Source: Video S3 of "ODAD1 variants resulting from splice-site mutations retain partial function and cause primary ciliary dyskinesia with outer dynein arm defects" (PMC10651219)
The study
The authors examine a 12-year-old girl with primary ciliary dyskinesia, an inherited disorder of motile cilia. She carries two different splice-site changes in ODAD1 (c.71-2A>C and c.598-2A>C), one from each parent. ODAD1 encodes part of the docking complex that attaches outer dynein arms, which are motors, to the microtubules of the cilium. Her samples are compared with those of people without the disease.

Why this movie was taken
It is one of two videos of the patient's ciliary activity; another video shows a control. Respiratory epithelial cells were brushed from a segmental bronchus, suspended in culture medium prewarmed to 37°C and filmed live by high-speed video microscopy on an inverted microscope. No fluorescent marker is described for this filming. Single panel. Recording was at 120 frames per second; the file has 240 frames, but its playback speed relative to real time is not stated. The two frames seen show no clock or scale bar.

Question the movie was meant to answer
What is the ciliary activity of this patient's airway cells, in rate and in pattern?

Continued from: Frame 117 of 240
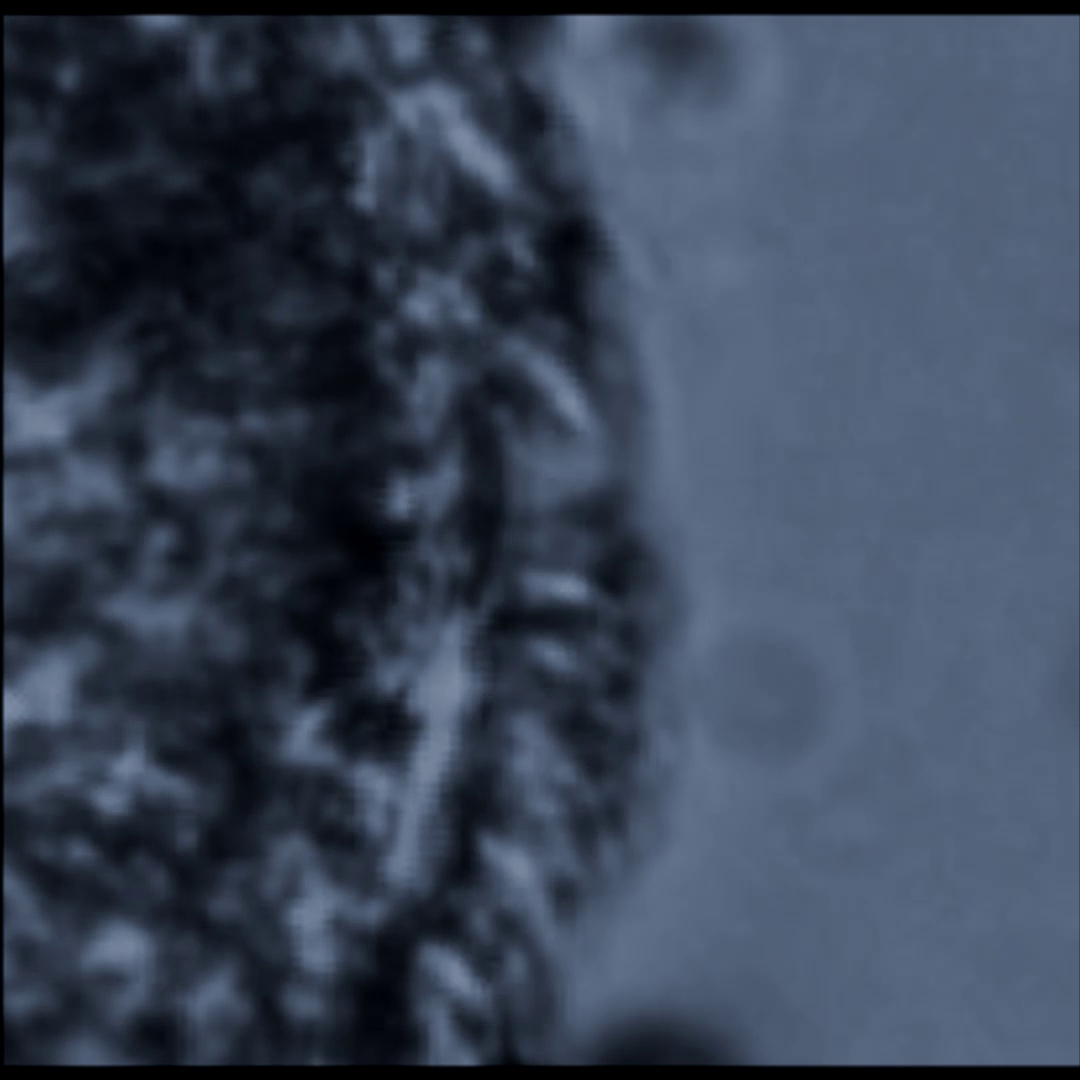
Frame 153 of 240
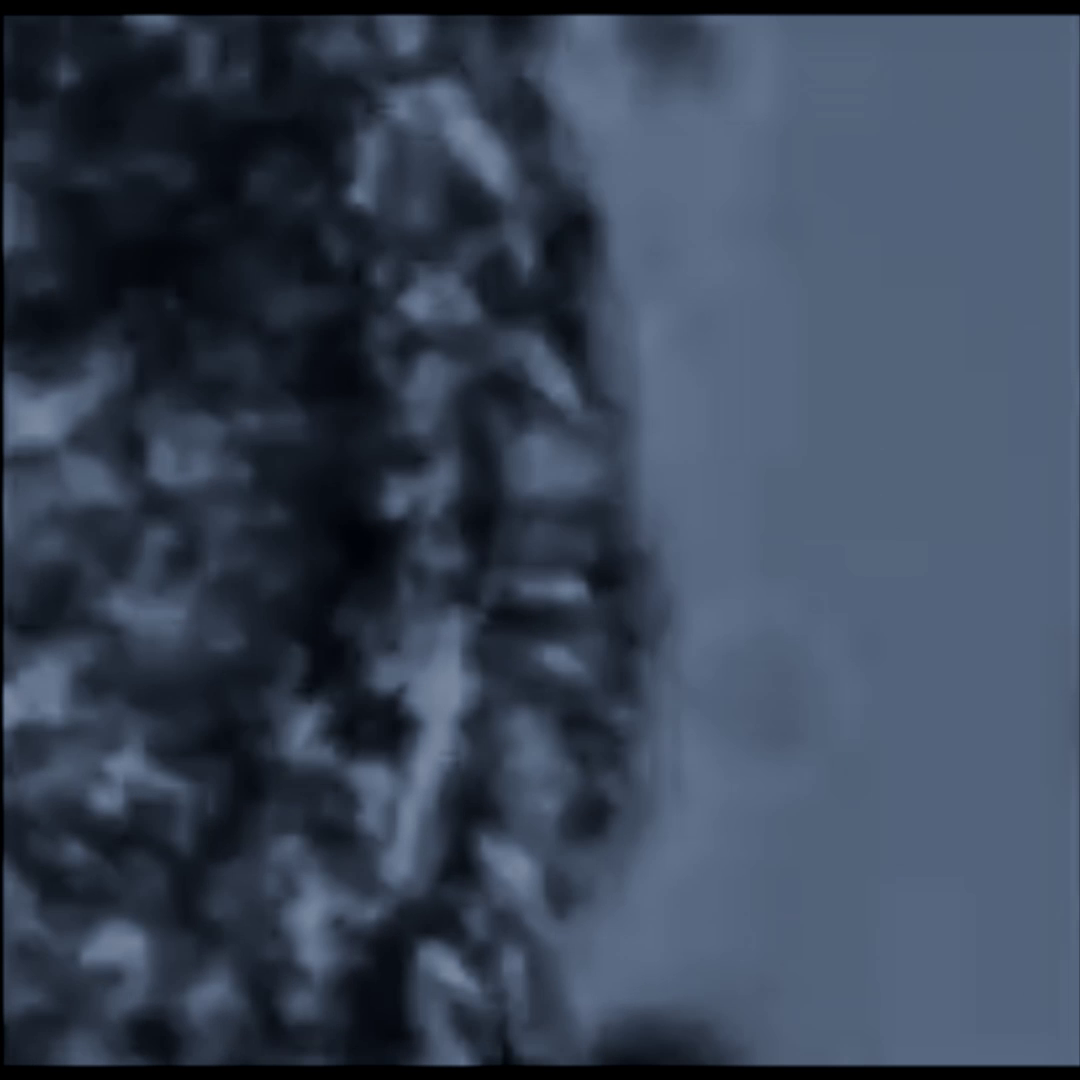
The cilia sustain the same slow, shallow beat wherever this interval can be read. In the upper group, the curved streak straightens and steepens, then bows outward again. The middle streak tips, fades and returns to point straight out. Both are at the stage of the cycle expected if one beat still takes about 240 ms, so the rate remains close to 4 Hz.

Part of the interval carries no reliable motion. From about frame 136 the whole picture, cell mass included, holds still for about 40 ms and then refreshes in patches until about frame 150, as heavy compression does. The upper streak's apparent long upright hold there is therefore not evidence that the cilia paused. When clear motion resumes, the cilia have moved on in their cycle by about the right amount, so the beat probably continued underneath.

A repeatable cycle implies that the motors still switch sliding back and forth, probably through inner arms, while power is low. The round body has still barely moved, and its fading here comes from the same compression.

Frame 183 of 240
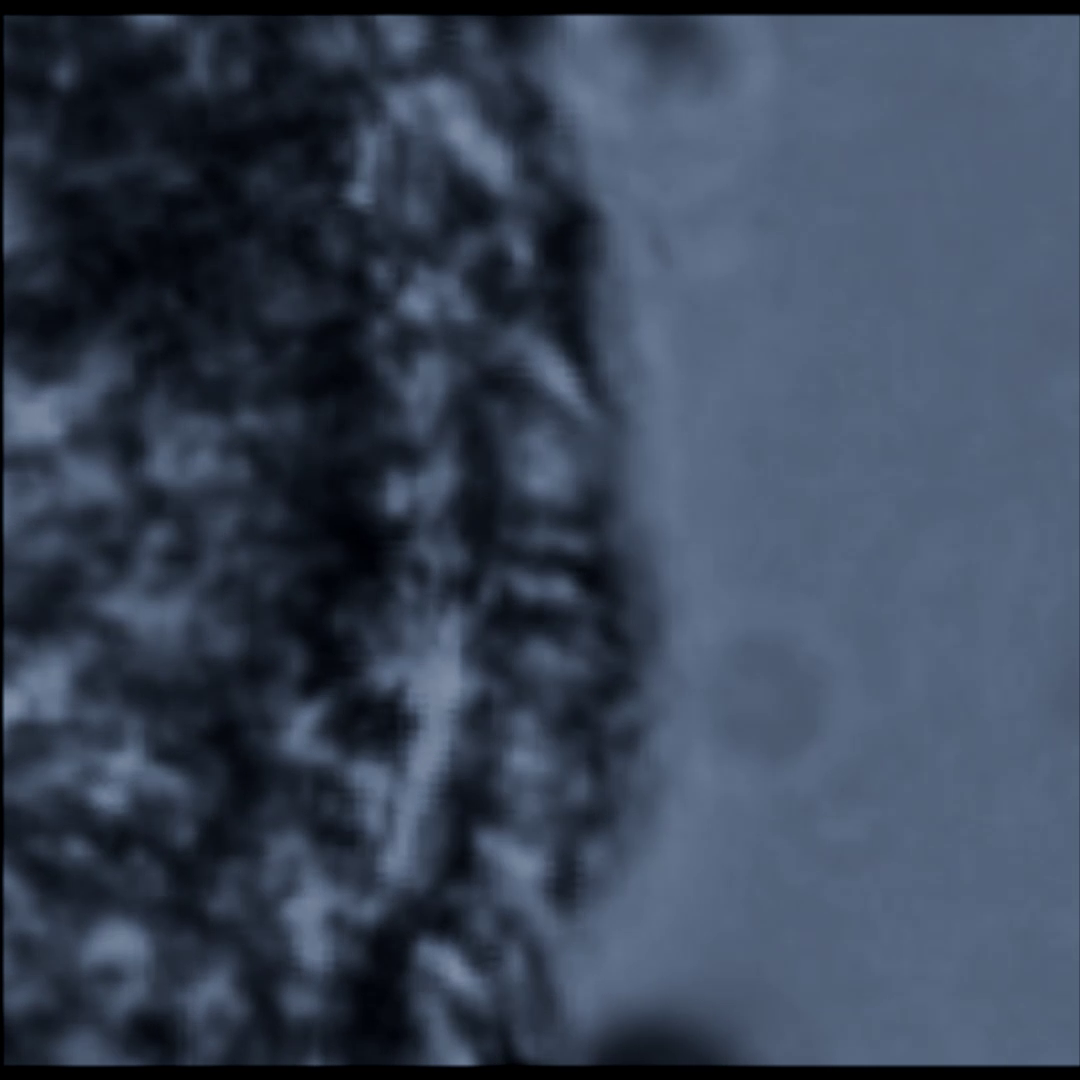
The cilia keep beating at a steady state, with one slow out-and-back stroke over this quarter second and no loss of amplitude. In the upper group, the slanted streak steepens, curves over and is back to a long slant, where it lingers. The swing from steep to slanted takes about 75 ms, much less than half of the cycle, so the stroke has faster and slower phases. In the middle, the outward-pointing cilia bend mostly toward their tips, blur, and recover a similar gently wavy shape.

The upper group returns to nearly its starting shape after about 240 ms, so the rate is still a little over 4 Hz. A normal 10–15 Hz beat would have completed two or three cycles.

The groups do not swing together. As the upper cilia swing out, a bulge of the fringe tips runs from them toward the middle in roughly 100 ms, so neighbouring stretches reach their outermost position in turn. This may be short-range coordination or a bend travelling along slanted cilia; it does not continue as a wave along the rest of the edge. The cilia are therefore rhythmic but slow, probably driven by inner arms. The nearby round body has hardly moved, so there is still no evident flow there.

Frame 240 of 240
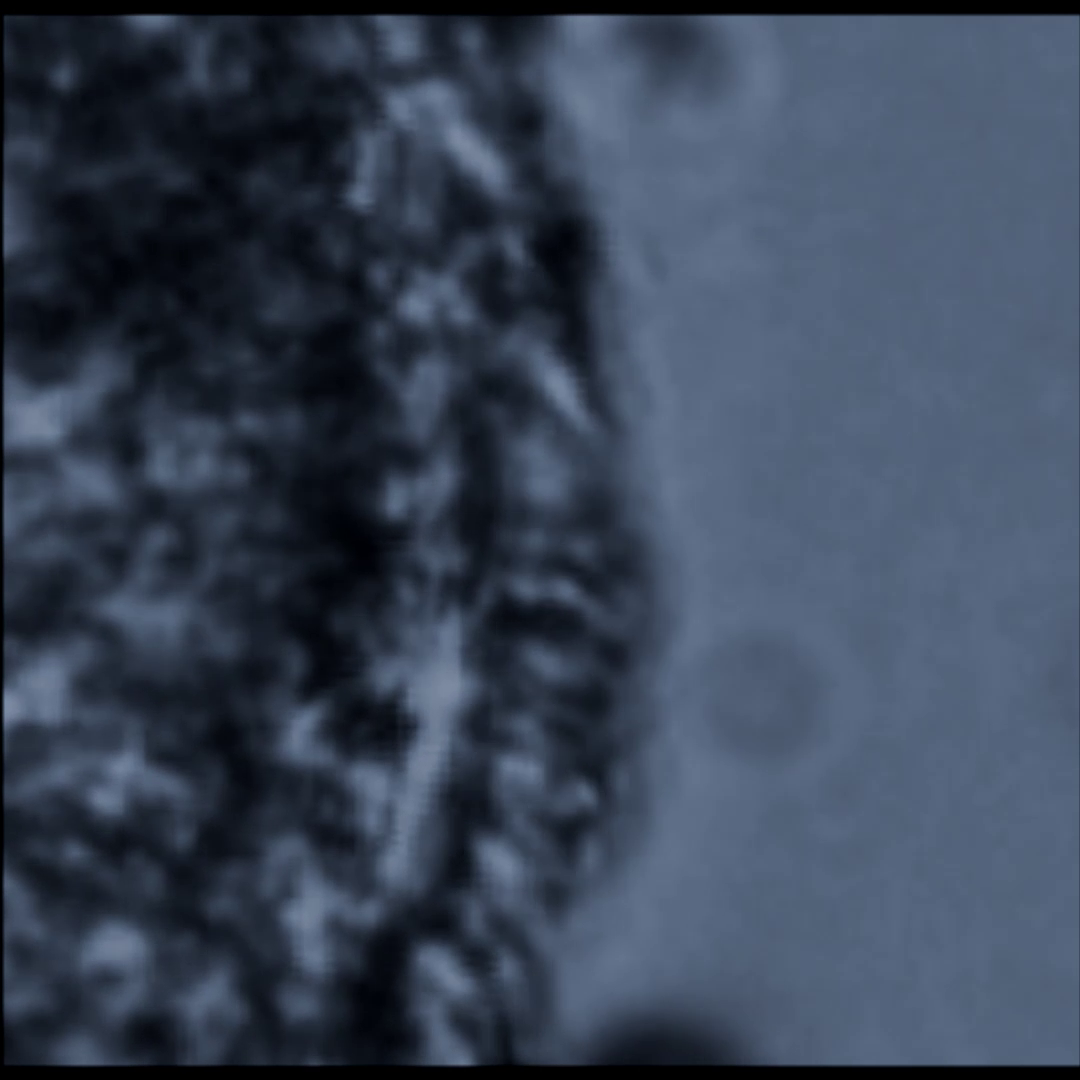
The cilia finish the movie in the same rhythm, still beating slowly through a small arc. In the upper group, the slanted streak steepens gradually, then bows and swings back to a long slant, twice in this interval. It ends close to where it was about 240 ms earlier, again roughly 4 Hz if every camera frame was kept. The visible streaks turn through only about 15–30°, and the tips move outward by about a tenth of the fringe's depth. Each beat again sends a short bulge of tips from the upper group toward the middle, while the lower cilia go at a slower pace, nearer 3–3.5 Hz, so the strip as a whole is not in step.

Over two seconds the nearby round body only trembles about its position, so the beat produces no evident transport there. Persistent rhythm with little reach fits inner arms working with few docked outer arms. In a patient with a truncated ODAD1 that kept some outer arms, cilia beat at about 6 Hz against about 16 Hz in controls [PMC8835943], whereas most reported ODAD1-deficient cilia are immotile. These splice variants may likewise leave some functional protein, but that is a guess; this movie cannot show arm content or exclude cooling or brushing damage.

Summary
Dynein motors bend airway cilia by sliding microtubule doublets; outer arms normally supply much of the power, while inner arms mainly shape the bend. Here the cilia keep a slow, shallow rhythm. In the first 0.12 s (frames 1–15) they bend without completing a stroke; by frame 30 the upper group has returned to its starting shape. Followed through every frame, its cycle lasts about 29 frames, roughly 240 ms or 4.1–4.3 Hz at 120 frames per second. The middle is similar, and the lower cilia are slower (about 3–4 Hz). The rhythm continues to the end (2 s); the hold after frame 136 is in the file, not the cilia. In each beat a bulge of tips runs a short way from the upper group toward the middle, but no wave crosses the tissue, and the nearby round body only trembles. Inner arms with few docked outer arms probably drive this beat, but that is inference.

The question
This girl's visible cilia move, but slowly and through a small arc: about 4 Hz, with streaks turning roughly 15–30°. The study's control video, with the same frame count, beats at about 13 Hz on the same assumed timebase, within the 10–15 Hz typical near 37°C; this also supports the timebase. The pattern is rhythmic, but the strip is not in step. The movie answers partly, because one strip cannot represent all her cells: in her other video the ciliary fringe is almost motionless. Overlap may hide stroke width, and cooling or brushing damage remain possible contributors. Other ODAD1 patients range from mostly immotile cilia to a 6 Hz beat with a truncated protein [PMC8835943].

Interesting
First, one girl's cells range from nearly still to a steady 4 Hz. Residual docking, cell maturity or mechanical stimulation by brushing could differ between cells; limited movement in fresh ODAD1 brushings but immotility in cultured epithelium has been reported [PMC13039848] (difference: high confidence; cause: low). Time many cells at controlled temperature, then stain them for DNAH5 and inner-arm components, and repeat after culture.

Second, the upper stroke is asymmetric: it steepens over about 130–180 ms and swings out in about 75–110 ms, and its bulge of tips travels about one ciliary length in 80–100 ms. Some power/recovery difference and short-range coordination may survive, although a bend running along slanted cilia would look alike (moderate confidence). Trace single cilia from side and top, with tracer beads to measure flow.

Third, the upper group's stroke shape changes gradually over the movie while its period holds: matched at the same phase, the first cycle resembles the next closely and later ones progressively less. Shape may vary independently of rate, but a slow focus shift, or the compression around frames 136–153, could contribute (low confidence). Film longer, uncompressed, at several focal planes.

